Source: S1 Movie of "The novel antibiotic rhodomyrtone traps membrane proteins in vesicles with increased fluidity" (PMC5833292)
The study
The authors ask how rhodomyrtone, a plant-derived antibiotic, acts on bacteria. They treat Bacillus subtilis with it and use microscopy of fluorescently tagged proteins and dyes, among other methods, to look for the cellular processes it affects.

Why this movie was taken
It follows one tagged protein over time in the same living cells during treatment. The strain is B. subtilis HS63, which makes DivIVA, a peripheral membrane protein involved in cell division, fused to GFP (msfGFP). The single greyscale panel shows GFP fluorescence; brighter means more signal. Cells lie on an agarose patch in a flow chamber at 30 °C with a constant flow of medium. A picture was taken of the untreated cells, then 0.5 μg/ml rhodomyrtone (1x MIC, the minimal inhibitory concentration) was fed in with the flow. There are 16 frames, one every 2 min, with a printed clock running from 0 to 30 min. Scale bar 5 μm.

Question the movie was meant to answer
Does the distribution of DivIVA-GFP in the cells change or stay the same during rhodomyrtone treatment, and if it changes, when and how?

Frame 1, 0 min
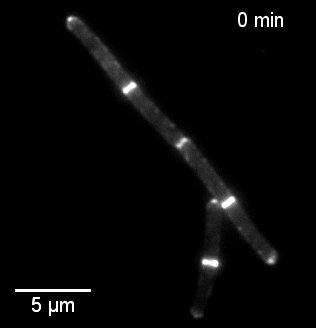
Two short chains of *B. subtilis* show a normal division pattern before the drug arrives: one of four rod-shaped cells joined at three septa, the other of two cells sharing one. From other work, DivIVA is a coiled-coil protein that binds the inner membrane face and assembles where the membrane is strongly concave, as in the rings on both sides of a closing septum (PMC10780868). There it recruits MinJ and, through it, MinCD, which stops FtsZ from building another division ring beside the new septum or at the poles.

DivIVA-GFP fits that preference here. It forms intense bands across three septa and weaker caps or spots at the free cell poles, leaving only a faint haze along the side walls and cell interior. The dimmer, uneven band in the middle of the longer chain could be a young septum still gathering DivIVA, but an older one is more likely: the middle septum of a four-cell chain usually forms first, and growing cells redeploy DivIVA from old division sites to new ones (PMC3927310). The two-cell chain has a fainter haze but an equally strong septal band.

Rhodomyrtone will now test what holds this pattern in place. Because DivIVA reads membrane shape, it can report disturbed membranes as well as disturbed division. If the drug creates new strongly curved membrane, DivIVA could gather away from septa and poles; if it blocks binding, the bands should fade into the cytoplasm. At 0 min there are no strong ectopic clusters.

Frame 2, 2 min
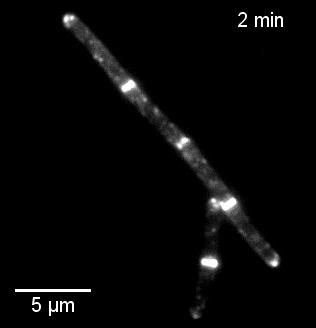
DivIVA is starting to gather into small clusters outside its usual sites, within the first 2 min of the drug reaching the flow. The smooth haze has turned grainy, with faint foci along the side walls of both chains, clearest in the two-cell chain where the haze between them has dimmed. This is probably existing protein redistributing, since 2 min is short for much new synthesis. Small, strongly curved patches of membrane could be capturing it, but self-assembly or altered lipid packing would look similar.

DivIVA has not left its normal sites. All four septal bands persist and look thicker, and the polar signal is stronger and more spotted. The dimmer middle septum has brightened, and its two ends near the side walls, already the brightest parts at 0 min, stand out as expected for a ring seen edge-on. The longer chain has lengthened by about 0.5 µm, roughly 2%, so growth probably continues. A focus shift could contribute to the thicker bands, so the weak foci need to persist or grow to count as a drug response.

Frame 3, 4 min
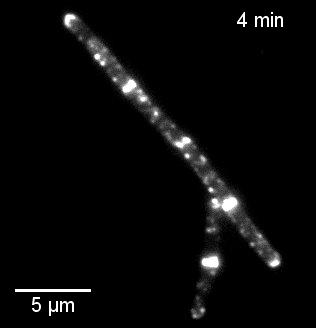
DivIVA is now clearly condensing into discrete clusters on the side walls, so the faint foci at 2 min were the start of the response and not just a focus shift. Several clusters brighten where weak ones already sat: the paired foci in the first cell of the longer chain and the two just past its first septum. Others are new, including one beside the middle septum. Growth at fixed places suggests that local sites on the membrane capture DivIVA and that its self-association then enlarges the clusters. The haze between them is patchier, as expected if they draw on diffuse protein, but it is not yet dimmer: the whole image is brighter here, more than protein synthesis could explain in 2 min, so the contrast of the foci is better evidence than their brightness. Small, strongly curved membrane patches remain a possible cause, but DivIVA alone cannot show them.

Septa and poles still hold DivIVA, and the middle septum keeps its two bright ends. Saturated septal bands could hide modest loss. The longer chain did not measurably lengthen over this interval, a hint that growth may be slowing.

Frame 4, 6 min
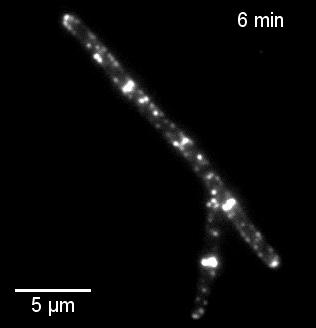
DivIVA clustering has spread along both chains, and the haze is giving way to many small foci. The change is clearest in the end cell of the longer chain, where diffuse signal has resolved into rows of spots along both side walls. This suggests capture sites scattered over the membrane, rather than a few spare division sites.

Some clusters persist, such as the bright pair in the first cell, but one beside the middle septum has faded while another on the opposite wall has become compact and brighter. The earlier idea of growth at fixed places therefore holds only for some clusters; others probably move, dissolve or exchange protein.

Polar DivIVA is also breaking up: the upper cap of the two-cell chain is now three spots, and the longer chain's upper cap is dimmer and patchier. The septal bands look smaller, so they may be losing protein, though sharper focus could contribute. The longer chain again shows no measurable lengthening, which strengthens the hint of slowed growth.

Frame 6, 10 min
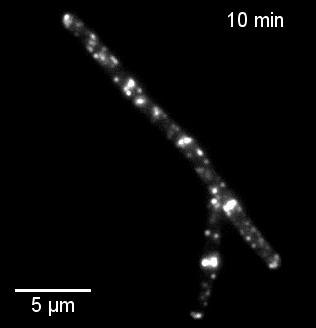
DivIVA is now being rearranged rather than simply collecting in more places: the side walls hold about 40 foci throughout, while clusters shift, join and gather near mid-cell, and an established septum loses its continuous band. In the longer chain's first cell the bright pair, which I called persistent, gives way to a crowd of foci at mid-cell with dim stretches on either side. The upper cell of the two-cell chain now has two distinct foci facing each other at mid-cell, weak at 8 min. Future division sites or DNA-poor membrane between chromosomes could favour capture there, but neither is labelled.

Beside the first septum of the longer chain, two neighbouring foci become one larger cluster, and the two-cell chain's upper polar spots condense from three into one bright and one weak. Fusion or protein exchange would both do this, and DivIVA's self-association would favour either.

The first septal band sheds a spot along its edge by 8 min and is several separate spots by 10 min; local membrane distortion there is possible but not visible. The third septum and the two-cell chain's septum stay intense, and the middle septum's two spots nearly join, so loss from septa is not general.

The longer chain gains less than 0.1 µm, so growth has slowed to near standstill. It also bends slightly at its middle septum.

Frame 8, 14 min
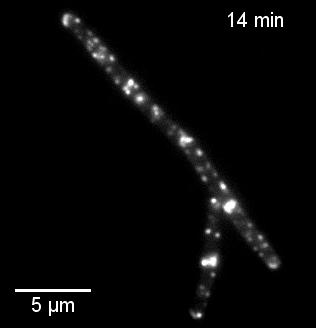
DivIVA clusters now behave in two ways: some shift and probably merge, while others stay anchored. Just before the third septum of the longer chain, a bright focus on the wall next to the two-cell chain's pole moves about 0.2 µm inward by 12 min; by 14 min it is gone and a weak focus about 0.6 µm away on the opposite wall has become bright. Fusion explains this well, but the crossing itself fell between frames, so one cluster dissolving while the other grows is also possible. The focus lies within the longer chain's outline, so exchange inside one cell is possible.

By contrast, the paired foci in the upper cell of the two-cell chain barely move, as expected for capture at fixed membrane sites.

The middle septum's two spots, which were nearly joining, have become an irregular patch spreading along the cell, so its DivIVA is also losing order. The third septum's band has rounded up, while the two-cell chain's septum is little changed. The longer chain again gains no more than about 0.1 µm, so growth remains very slow.

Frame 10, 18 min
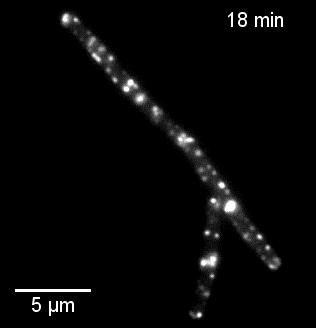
DivIVA rearrangement is slowing and becoming mostly local: neighbouring foci consolidate while the larger clusters hold their positions, and between 16 and 18 min the side-wall pattern changes very little. In the first cell of the longer chain, the crowd of small foci gives way to fewer, elongated patches along the side walls, one already bright by 16 min. At the first septum, several spots resolve into two compact ones with a weak neighbour, and the curved cap at that chain's upper pole condenses into one large focus beside a smaller one already present at 14 min. Short-range fusion or protein exchange would explain all three.

The paired foci in the two-cell chain and the large cluster after the first septum stay put, supporting anchoring to stable membrane sites. The focus that brightened before the third septum also persists, so that change ended in lasting capture.

DivIVA at the middle septum splits into spots, and the two-cell chain's septum is now more lobed, so it too is probably losing its even band. The third septum remains a compact, saturated mass. The longer chain gains less than 0.1 µm.

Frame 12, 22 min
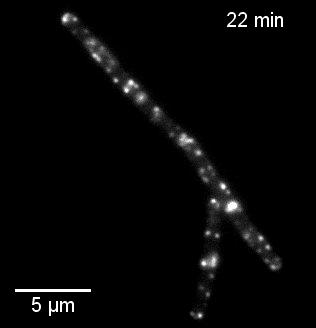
DivIVA has largely settled into a stable clustered state: nearly every large cluster present at 18 min is still in the same place. The paired foci in the two-cell chain, the focus captured before the third septum and the two wall foci in the longer chain's end cell hardly move, which strengthens the case for anchoring at lasting membrane sites. Remaining change is confined to weaker clusters: in the first cell, a distinct focus on one wall is drawn out at 20 min and blends into haze by 22 min, and one of the small foci in the third cell fades.

DivIVA dims in both chains between 20 and 22 min, at septa and side walls alike. So sudden a drop, with softer outlines, fits a focus change or bleaching better than clusters dissolving. The two-cell chain's septum now shows a compact spot beside a broader patch, supporting loss of its even band. Neither chain measurably lengthens.

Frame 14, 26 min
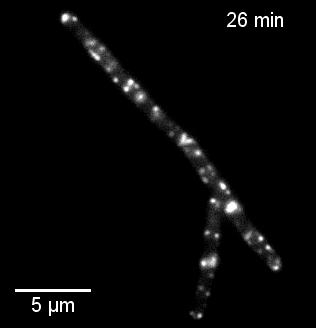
DivIVA stays in its clustered state with the drug still flowing, and shows no return toward even septal bands or smooth polar caps. The paired foci in the two-cell chain, the cluster after the first septum, the focus before the third septum and the two wall foci in the end cell all keep their places, as does the large and small focus pair at the longer chain's upper pole, as expected if lasting membrane sites hold them.

Only short-range remodelling continues. At the longer chain's far pole, several weak spots give way to one brighter spot on a faint cap. A weak focus in the end cell is drawn into a short streak by 26 min, and DivIVA at the middle septum takes on an angular, V-like shape. Local exchange or fusion probably explains these, though slight refocusing could contribute.

DivIVA signal partly recovers, so the dimming at 22 min was more likely focus than bleaching. The longer chain is now about 0.3 µm longer than at 6 min, too little to see in any one step, so growth is very slow rather than stopped.

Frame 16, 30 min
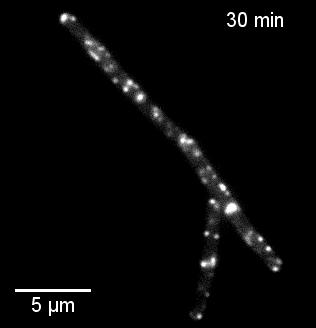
DivIVA ends the movie still clustered: most large clusters hold their places, while local remodelling continues slowly. In the two-cell chain, the septal patch resolves into two lobes at opposite walls, supporting loss of its even band, and one of the lower cell's two weak mid-cell foci fades. Several end-cell and third-cell foci weaken at 28 min and return in place, while the cluster after the first septum turns compact and bright in that same frame, so a focus shift probably explains both. The V-like shape at the middle septum was also transient.

DivIVA foci are not scattered evenly. In five of the six cells they lie thickest around mid-cell, so some capture sites could be future division sites rather than membrane altered at random. The facing pair in the two-cell chain's upper cell is the clearest case, yet it never became a band.

Overall, DivIVA redistributes within minutes, rearranges until about 16–18 min, and then largely holds, with no visible recovery. The longer chain keeps growing, but only at about 0.015 µm per minute. Capture by altered membrane remains a good explanation, but curved and unusually fluid patches would look alike here. In other work rhodomyrtone creates fluid membrane domains that gather many membrane proteins (PMC11504083), so a membrane dye is needed.

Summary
DivIVA binds the inner face of the membrane and, from other work, prefers strongly concave sites such as septa and poles. At 0 min it fits that preference, with septal bands, polar caps and only a faint haze elsewhere. By 2 min of rhodomyrtone the haze turns grainy, and by 4 min DivIVA forms distinct clusters along the side walls while septa and poles stay bright. Distinct side-wall foci rise from about 15 at 0 min to nearly 40 at 6 min. From 6 to 14 min they rearrange: some merge, and they thicken around mid-cell. Polar caps become spots, and the longer chain's first septal band is broken up by 10 min. From about 16–18 min most large clusters hold their places, and this pattern lasts to 30 min. Capture at altered membrane sites followed by self-association probably explains this; in other work rhodomyrtone makes fluid membrane domains that gather many membrane proteins (PMC11504083).

The longer chain extends by just over 4% in all, more than half of it in the first 4 min. Growth therefore probably slowed strongly rather than stopping.

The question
DivIVA-GFP distribution changes. It begins by 2 min, is unmistakable at 4 min, and reorganises until about 16–18 min, after which only local remodelling continues. DivIVA moves from even septal bands, polar caps and haze to scattered clusters; it does not simply leave septa and poles, where it remains as spots or compact masses.

The movie answers when and how clearly for these cells: compare 0 with 4, 14 and 30 min. It answers cause only partly. There is one untreated frame, no drug-free flow control and only two chains; saturation, changes in overall brightness and focus shifts limit intensity comparisons. The membrane itself is not visible, so curved, fluid or lipid-altered patches cannot be told apart.

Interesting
1. Septa respond differently. The longer chain's first septum fragments by 10 min, and it and the two-cell chain's septum each fall from about 8% to 5% of the total signal by 30 min. The third stays a compact mass, and the dimmer, probably older middle septum keeps its share. Septal age or closure may matter. The difference is fairly certain, though saturation may hide loss; the cause is a guess. Test with a membrane dye, cell-wall labelling and shorter exposures.

2. DivIVA foci gather around mid-cell. Before the drug, mid-cell was no brighter than the flanks in any cell; from 18 min it is about 1.5–2.4 times brighter in five of six cells. The clearest case is the facing pair in the two-cell chain's upper cell, distinct by 10 min and never a band. Stalled division sites or DNA-poor membrane could capture DivIVA there. Confidence is moderate for the pattern, low for the cause. Test by co-imaging FtsZ, DNA and a membrane dye.

3. Clusters differ in mobility. One focus near the third septum shifted inward and vanished by 14 min as a focus on the opposite wall brightened, perhaps by merging, while others stayed fixed. This could separate mobile assemblies from ones held at membrane sites. Confidence is low to moderate, since dissolution and regrowth could look alike. Test with second-scale imaging and FRAP.

